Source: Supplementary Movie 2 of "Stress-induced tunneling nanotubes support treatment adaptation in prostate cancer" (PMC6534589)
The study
The authors grow human prostate cancer cell lines under metabolic stress or androgen receptor blockade and study tunneling nanotubes (TNTs), thin actin-based membranous bridges that hover between distant cells, together with stress chaperone proteins such as clusterin (CLU).

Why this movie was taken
It is the live-imaging part of the work on stress chaperones and TNTs. LNCaP cells were co-transfected with plasmids for mCherry-tagged CLU (red) and eGFP (green, the channel in which cells and TNTs are seen); red and green overlap looks yellow or orange. 24 hours later they were put in charcoal-stripped serum (androgen deprivation) for another 24 hours. Live imaging was at 37 °C and 5% CO2 on a spinning disc microscope, 40x oil lens. Single panel, 120 frames. The printed clock runs from 0 to 39:40.973, read here as minutes:seconds, so about 20 s per frame; the paper quotes its stills in seconds, so the unit is not fully certain. No scale bar is shown.

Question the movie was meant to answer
Where is tagged CLU in these cells and any TNTs, and does its position change over time?

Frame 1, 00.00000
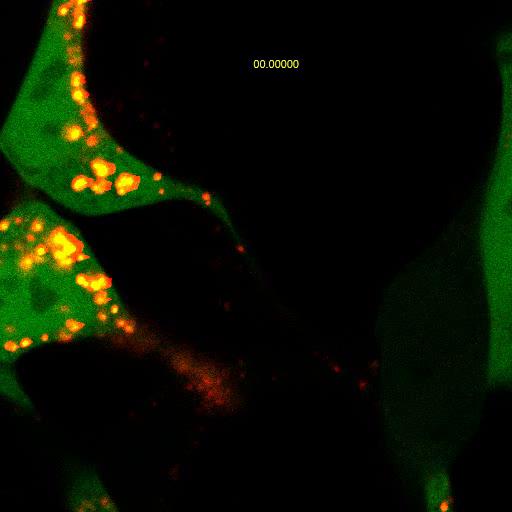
These are LNCaP prostate cancer cells, androgen-dependent cells now deprived of hormone for about a day. Clusterin is a glycoprotein chaperone that normally folds in the ER, passes through the Golgi and is secreted; in other work, stress raises its expression and can keep some of it inside cells, where it limits protein aggregation and death. TNTs could carry such cargo between cells along their cytoskeleton, so the movie asks whether CLU stays put or travels.

At the start, CLU-mCherry is packaged rather than dissolved in the cytosol: the two CLU-rich cells hold separate puncta and large clusters, many lying near the cell edge, while eGFP fills the cell bodies. These are probably secretory or endolysosomal compartments, though overexpression aggregates are possible; overlap with eGFP does not identify them.

The upper cell sends a tapering process toward a weakly expressing neighbour, with small CLU puncta spaced along it. More puncta lie roughly in line beyond the point where eGFP fades, close to that neighbour, so the bridge may continue out of focus. Neither contact nor suspension above the substrate is established. The lower cell also has CLU in a blurred extension. The two neighbours opposite contain little visible CLU, but one frame cannot show direction or transfer.

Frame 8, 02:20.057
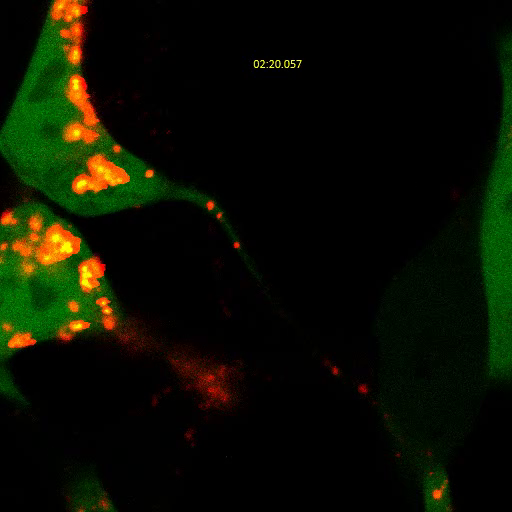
CLU-carrying compartments are being moved individually, with reversals, inside the upper cell's process. The outer of the paired puncta advances away from the cell body, then pauses. Its partner first slips back, then follows outward. Meanwhile a punctum at the process base shifts toward the cell interior. Such independent motion argues against simple drift of the whole process and suggests motor-driven transport, probably on microtubules or actin. The farther puncta barely move, so no CLU packet has yet been seen crossing.

The bridge now looks more continuous, its faint eGFP reaching toward the distant puncta. New CLU spots continue along the dim neighbour's edge toward the brighter process below it, so the earlier candidate destination is less secure: the bridge may bypass the dim cell.

In the upper cell body, separate CLU compartments gather into one large cluster, while those at the lower cell's edge regroup. This could be tethering or fusion, though bright overlapping signal cannot distinguish them.

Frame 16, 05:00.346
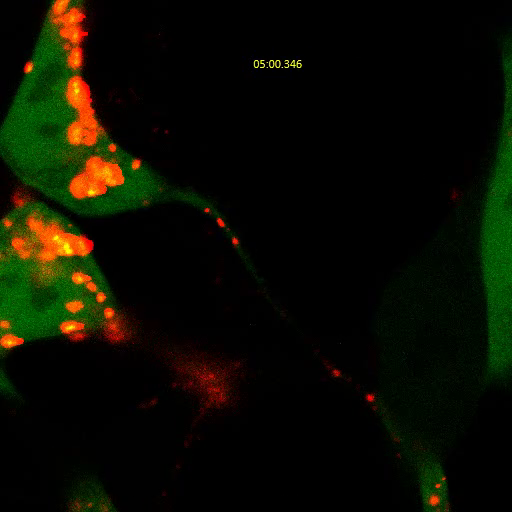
CLU compartments keep shuttling both ways in the upper cell's process without net delivery. The larger, inner one of the paired puncta first backs toward the cell body, reverses at about 3:20, and by about 4:00 has caught its partner. At 4:20 the joined spot runs up against the outermost punctum, so all three form one streak with faint specks just beyond it. By 4:40 a gap has reopened and the joined spot is heading back, while the outermost punctum stays put; at 5:00 a smaller punctum lies behind it, either separated off or newly arrived. Stop-and-reverse travel fits competing motors or brief tethering to the cytoskeleton.

Farther out, one CLU punctum now advances along the dim neighbour's edge, mostly in the first minute, then stalls. Clearer eGFP follows that edge into the brighter process below, strengthening the bypass route, but neither a continuous connection nor a complete crossing is shown.

In the cell bodies, the lower cell's edge cluster splits: its upper part joins the central cluster, while smaller compartments remain along the edge. In the upper cell, a CLU compartment appears at the opposite edge and runs along it, so trafficking is not confined to the process.

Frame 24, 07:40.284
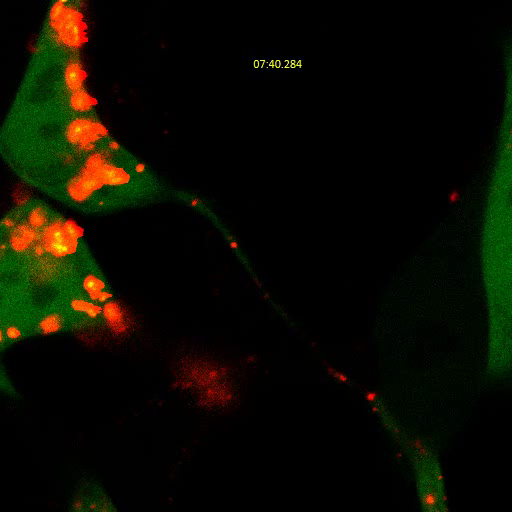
CLU traffic in the upper cell's process is now net retrograde near the base: the two inner puncta travel back toward the cell body, drawing together into one elongated spot by about 6:00 and separating again by 6:20. One then reaches the base and is lost from view, probably into the cell body or out of focus, while the other parks in the neck. Their apparent merging was therefore close passage or tethering, not fusion. The outermost punctum hardly moves, so the whole process is not retracting; minus-end motors such as dynein are a plausible cause.

From about 5:40, small faint CLU puncta appear beyond the outermost punctum, and by 6:40 they dot the formerly empty middle stretch. The farther ones show up later, which would fit outward release from the upper cell's side, but bridge eGFP strengthens there too, so they may simply be coming into focus. Farther along, one punctum creeps outward, its leading neighbour stays put, and CLU spots become clearer where the route meets the brighter process.

In the lower cell, edge compartments gather into fewer, larger bodies and the central cluster compacts, consistent with clustering or fusion.

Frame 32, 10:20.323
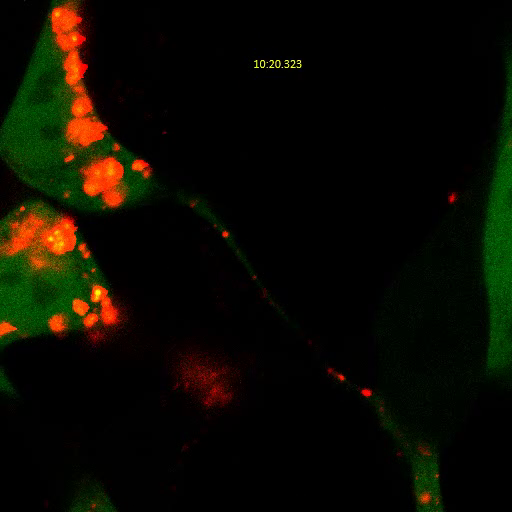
CLU compartments in the bridge still show no net delivery. The outermost punctum of the upper cell's process, nearly still before, now creeps back toward the cell body from about 8:20, and the leading punctum by the dim neighbour also shifts back slightly. The brighter process beyond moves a little the same way, so slow shortening or sideways movement of the bridge may contribute. The trailing distal puncta barely move, however, so uniform drift cannot explain everything; cytoskeletal transport remains plausible.

The base of the process is fading from view: its eGFP drops by nearly half in this interval while the cell body loses only about a tenth, leaving a dark gap before the still visible bridge. The base has probably left the focal plane or thinned; the movie does not show it break.

CLU also moves outward: in the upper cell body, a compartment becomes distinct beside the large cluster by about 9:00 and joins the edge punctum near the process base by 10:00. It has not entered the process.

The upper cell's edge clusters spread into a nearly continuous chain. In the lower cell, a rod-like compartment separates into two by 8:40, and small puncta later line the edge. This weakens the earlier fusion reading and favours reversible clustering, perhaps with fission.

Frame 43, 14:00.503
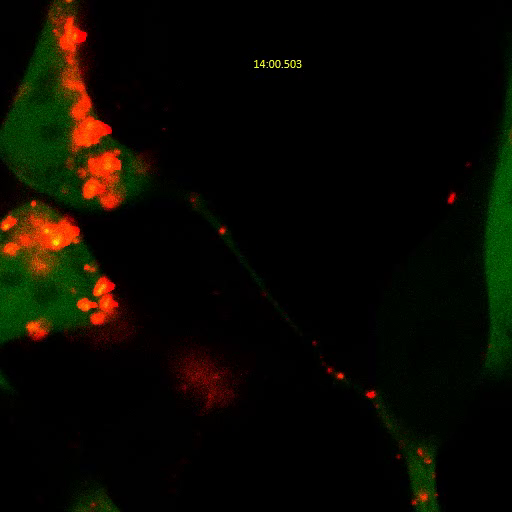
CLU compartments in the bridge move in opposite directions, but only briefly. Between about 11:00 and 11:40, the outermost punctum of the upper cell's process slips a little farther back, while the leading punctum by the dim neighbour jumps toward the brighter process. The leading punctum then slides most of the way back by about 13:00, as the trailing pair behind it barely moves. Such opposed movement makes whole-bridge shortening, suggested earlier, less likely; a short motor step followed by release, or recoil of an elastic tether, fits better. Small puncta become clearer just behind that pair, but their origin is uncertain and no crossing is seen.

The compartment gathered at the process base has not supplied the bridge: it tightens into one spot by 11:00, then blurs in place by 11:40, probably moving up or down out of focus.

CLU keeps regrouping in both cell bodies. The upper cell's large basal cluster loosens into separate bodies. The lower cell's row of edge puncta thins by 12:40, and after that a larger compartment travels along its lower edge away from the edge cluster, supporting reversible clustering with continued active transport.

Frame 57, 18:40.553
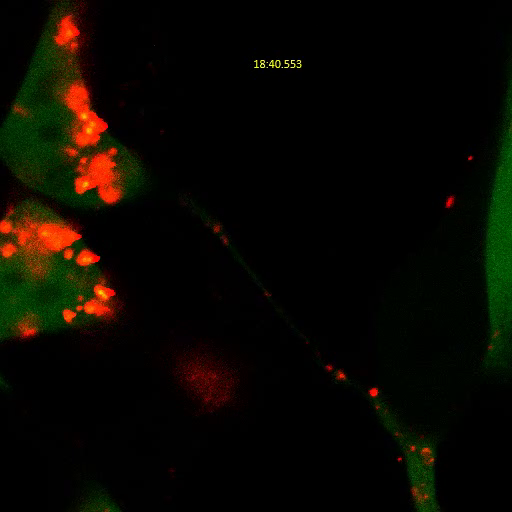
CLU compartments in the bridge keep making short local movements without a complete crossing. The upper cell's outermost process punctum creeps back toward its cell body until about 17:00, then stalls. By 18:40 two puncta lie there, one slightly farther out, so the punctum has split or a second has moved or come into focus. The leading punctum beside the dim neighbour stays nearly parked. Beyond it, a CLU spot becomes distinct in the neck by 15:40 and shifts a little both ways. It could come from either cell, so delivery remains unproven.

The lower cell shows faster, longer transport: between 14:40 and 15:40 a large compartment appears to leave the edge cluster and travel along the edge to the central cluster, where it parks beside it without visibly merging. This favours active transport and docking. The upper cell's edge chain breaks up as its basal cluster tightens again. The compartment at its process base sharpens near 17:00, then disappears by 18:40, probably out of focus, with no visible entry into the bridge.

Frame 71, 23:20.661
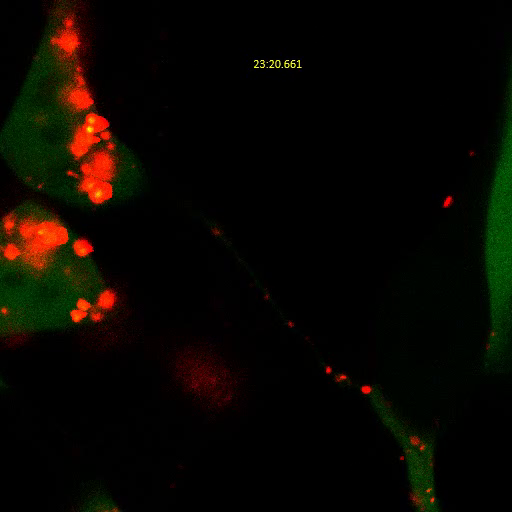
A CLU packet now makes the first sustained outward run along the bridge. The outer of the two puncta in the upper cell's process leaves its partner by 19:20, makes its longest step in the next 20 s, and meets the small mid-bridge punctum by about 20:20. It lingers there, edging past at 21:40 and falling back, then pulls away for good by 22:40 and continues outward through 23:20. The departing spot is the brighter one, like the arriving packet, and the spot left behind is dim, like the original mid-bridge punctum; so one packet probably passed the other rather than handing over. With its neighbours nearly still, bridge drift cannot explain it; motors on a cytoskeletal track, such as kinesin on microtubules or myosin on actin, probably do. It has not reached the distal pair.

The leading punctum instead slips back toward the upper cell between about 19:20 and 21:00, then parks. A large CLU body in the end of the brighter process shifts the same way over these minutes, and eGFP in its neck strengthens, so the end of that process may be moving toward the bridge and carrying the punctum with it. No complete crossing is seen.

In the lower cell, edge compartments round up and regroup, while one on the lower edge blurs and fades, probably out of focus.

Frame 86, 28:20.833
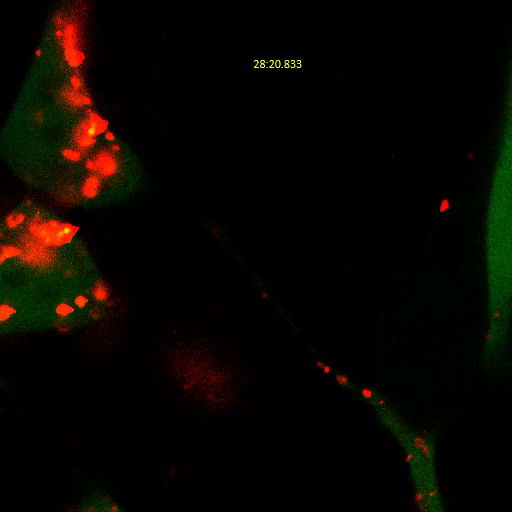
The CLU packet that began running outward along the bridge now completes its trip to the distal pair beside the dim neighbour. It advances fairly steadily until about 25:20, pauses until about 27:40, then moves up to lie against the pair's trailing punctum by 28:20, still distinguishable from it. The mid-bridge punctum it left behind stays parked, so this is run-pause-run cargo transport, probably motor-driven, rather than bridge drift. It is the clearest net outward movement yet, but not a full cell-to-cell crossing.

A small CLU punctum also becomes distinct just beyond the leading punctum by 24:00, in the neck of the brighter process, and stays there; its source is unknown. At the upper cell's end, small compartments show between the basal cluster and process base from 25:00 to 26:40, then vanish, so entry is unproven.

In the lower cell, the large edge compartment docks onto the central cluster by 27:20. One CLU body there, and another in the brighter process, look ring-like, favouring membrane-bound vesicles over solid aggregates.

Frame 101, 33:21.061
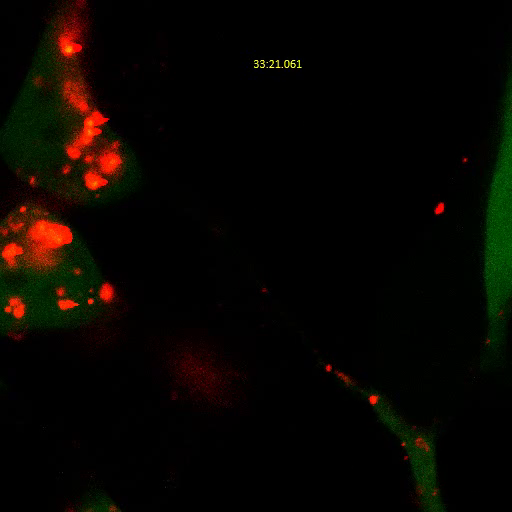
CLU is now moving deeper into the neck of the brighter process, at the far end of the bridge. The leading punctum, held beside the dim neighbour with only small back-and-forth moves, steps outward between about 30:40 and 31:40 and then parks. The small neck punctum ahead of it disappears as a separate spot, so they may have met, or the small one moved on or out of focus. Behind it, the newly docked pair becomes one compact spot plus a streak of CLU reaching the next punctum by 30:00. The compact spot then dims as the next one brightens and lengthens, so one packet has probably moved forward from one to the other. The mid-bridge punctum barely moves, favouring local motor-driven steps over whole-bridge drift. No single packet has been followed from cell to cell.

In the upper cell, two large basal bodies press together by 30:40, begin to part by 31:40 and are clear of each other by about 33:00, further evidence of reversible tethering. In the lower cell, one compartment resolves into several smaller bodies, by fission or loosening, while its corner body sharpens, probably coming into focus.

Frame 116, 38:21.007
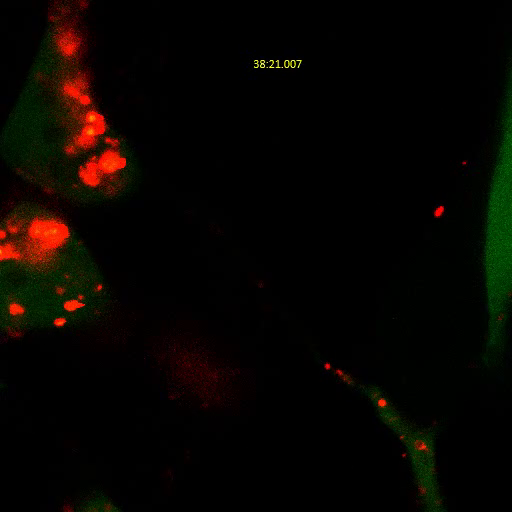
CLU makes another clear step outward at the bridge's far end. The leading punctum, parked until 37:21, jumps about its own width or more deeper into the neck of the brighter process within the next 20 to 40 s, and eGFP now surrounds it. The spots behind it stay put or slip slightly the other way, so this is a local, probably motor-driven hop rather than bridge drift. It supports continuity between the neck and the bridge edge, but this packet was already at the distal end when filming began. Its cell of origin is unknown, and no full crossing has been shown.

Before that hop, from about 33:40 to 35:20, the CLU body just behind the leading punctum draws out into a thin streak that nearly reaches the neck, then shortens again by 36:00. This could be a vesicle pulled into a tubule by motors, or a row of unresolved small carriers.

In the lower cell, the large corner compartment disappears by 34:01, too abruptly to distinguish defocus from rapid transport or secretion. Another appears on the lower edge at 36:00, runs along it away from the corner, then partly returns; it could be the same one. A compartment at the upper edge reaches the central cluster by 35:00. In the upper cell, the two large basal bodies stay apart until 37:21, then press together again by 38:21.

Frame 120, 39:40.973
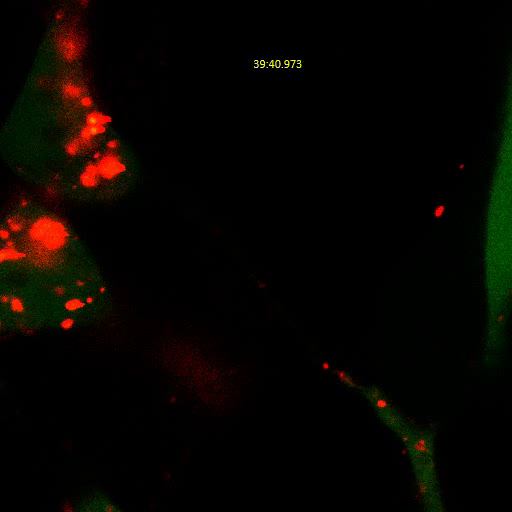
CLU in the bridge is now almost entirely parked. The leading punctum holds its new place in the brighter process's neck, so its last hop was not immediately reversed. The spots behind it and the mid-bridge punctum shift only slightly, fitting a pause in run-pause-run transport.

The cell bodies stay active. In the upper cell, the two large basal bodies remain in contact. The pointed ends on its brightest CLU bodies all face the same way, as they do in the lower cell, so they are probably an imaging effect rather than membrane pulled out by motors. In the lower cell, a small punctum beside an edge compartment stands clear of it by 38:40, by separation or movement, and a larger one hops along the lower edge only after 39:20. The central cluster rounds up, consistent with tighter packing or fusion.

Over the whole movie, CLU occupies mobile compartments in the cells and along an apparent bridge. It changes position in both directions, but transfer from one cell into another was never followed to completion.

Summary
Two hormone-deprived LNCaP cells hold tagged CLU in discrete compartments, probably secretory, endolysosomal or autophagic, and keep moving them. Large bodies repeatedly cluster, dock and separate in the cell bodies, while only small puncta appear along an apparent bridge from the upper cell past a dim neighbour to a brighter process. At 0:00 CLU already lies near both ends of this route, and by 7:40 faint eGFP traces more of it. Neighbouring puncta pause, reverse and travel independently, favouring motor-driven transport on cytoskeletal tracks over bulk drift. Inner puncta return toward the upper cell by 7:40. One packet runs outward from about 19:20, probably passes a resident mid-bridge punctum, reaches the distal pair by 28:20, and CLU shifts on to the next punctum of that pair by about 30:20. The leading punctum steps into the brighter process's neck at about 31:00 and again just after 37:21, then stays there through 39:40.

The two ends of the bridge change oppositely. Near the upper cell, bridge eGFP falls from the first minutes to about 3% of its starting level, while the cell body keeps about a fifth, and the innermost remaining punctum blurs. In the distal neck eGFP roughly triples. Bleaching alone cannot do this; a shifting focal plane probably contributes, with real thinning or advance of the processes possible. Continuity at the end therefore cannot be judged.

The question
The movie answers partly. It clearly shows CLU in mobile compartments within cell bodies and along the bridge, and its position changes: retrograde near the upper cell by 7:40, outward between 18:40 and 28:20, and deeper into the distal neck by 39:40. Two-way vesicle traffic is known from bridges between other prostate cancer cells [PMC11762852]. It does not show a complete transfer. No packet was followed from one cell into another, and the distal CLU was present at 0:00 with unknown origin. Nor does the movie establish a TNT: actin, suspension above the substrate and open-ended continuity are untested, and carriers could even ride outside the membrane. Without an unstressed control, it cannot link this traffic to androgen deprivation.

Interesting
First, large CLU bodies stay in the cell bodies while small puncta occupy the bridge. The narrow entrance may select cargo by size, or carriers may form separately. The pattern is clear, its cause uncertain. Faster volumetric imaging with Rab, LAMP1 and Golgi markers would test this.

Second, some CLU bodies look ring-like, notably in the brighter process at 26:00 and 28:20, where the signal is not saturated. In stressed PC3 prostate cancer cells, CLU forms rings with LAMP1 around LC3 [PMC4275590], so autolysosomes are a candidate; confidence is moderate. LC3 and LAMP1 markers, super-resolution imaging and endogenous CLU staining would separate them from overexpression aggregates.

Third, CLU puncta appear near the dim cell's far upper border by 7:40, and the larger brightens and shifts gradually along it through 39:40. This could be captured secreted CLU, internal cargo or passive movement with the border; confidence is low. A membrane dye, surface-accessible CLU labelling and co-culture of separately labelled donor and acceptor cells would distinguish these.

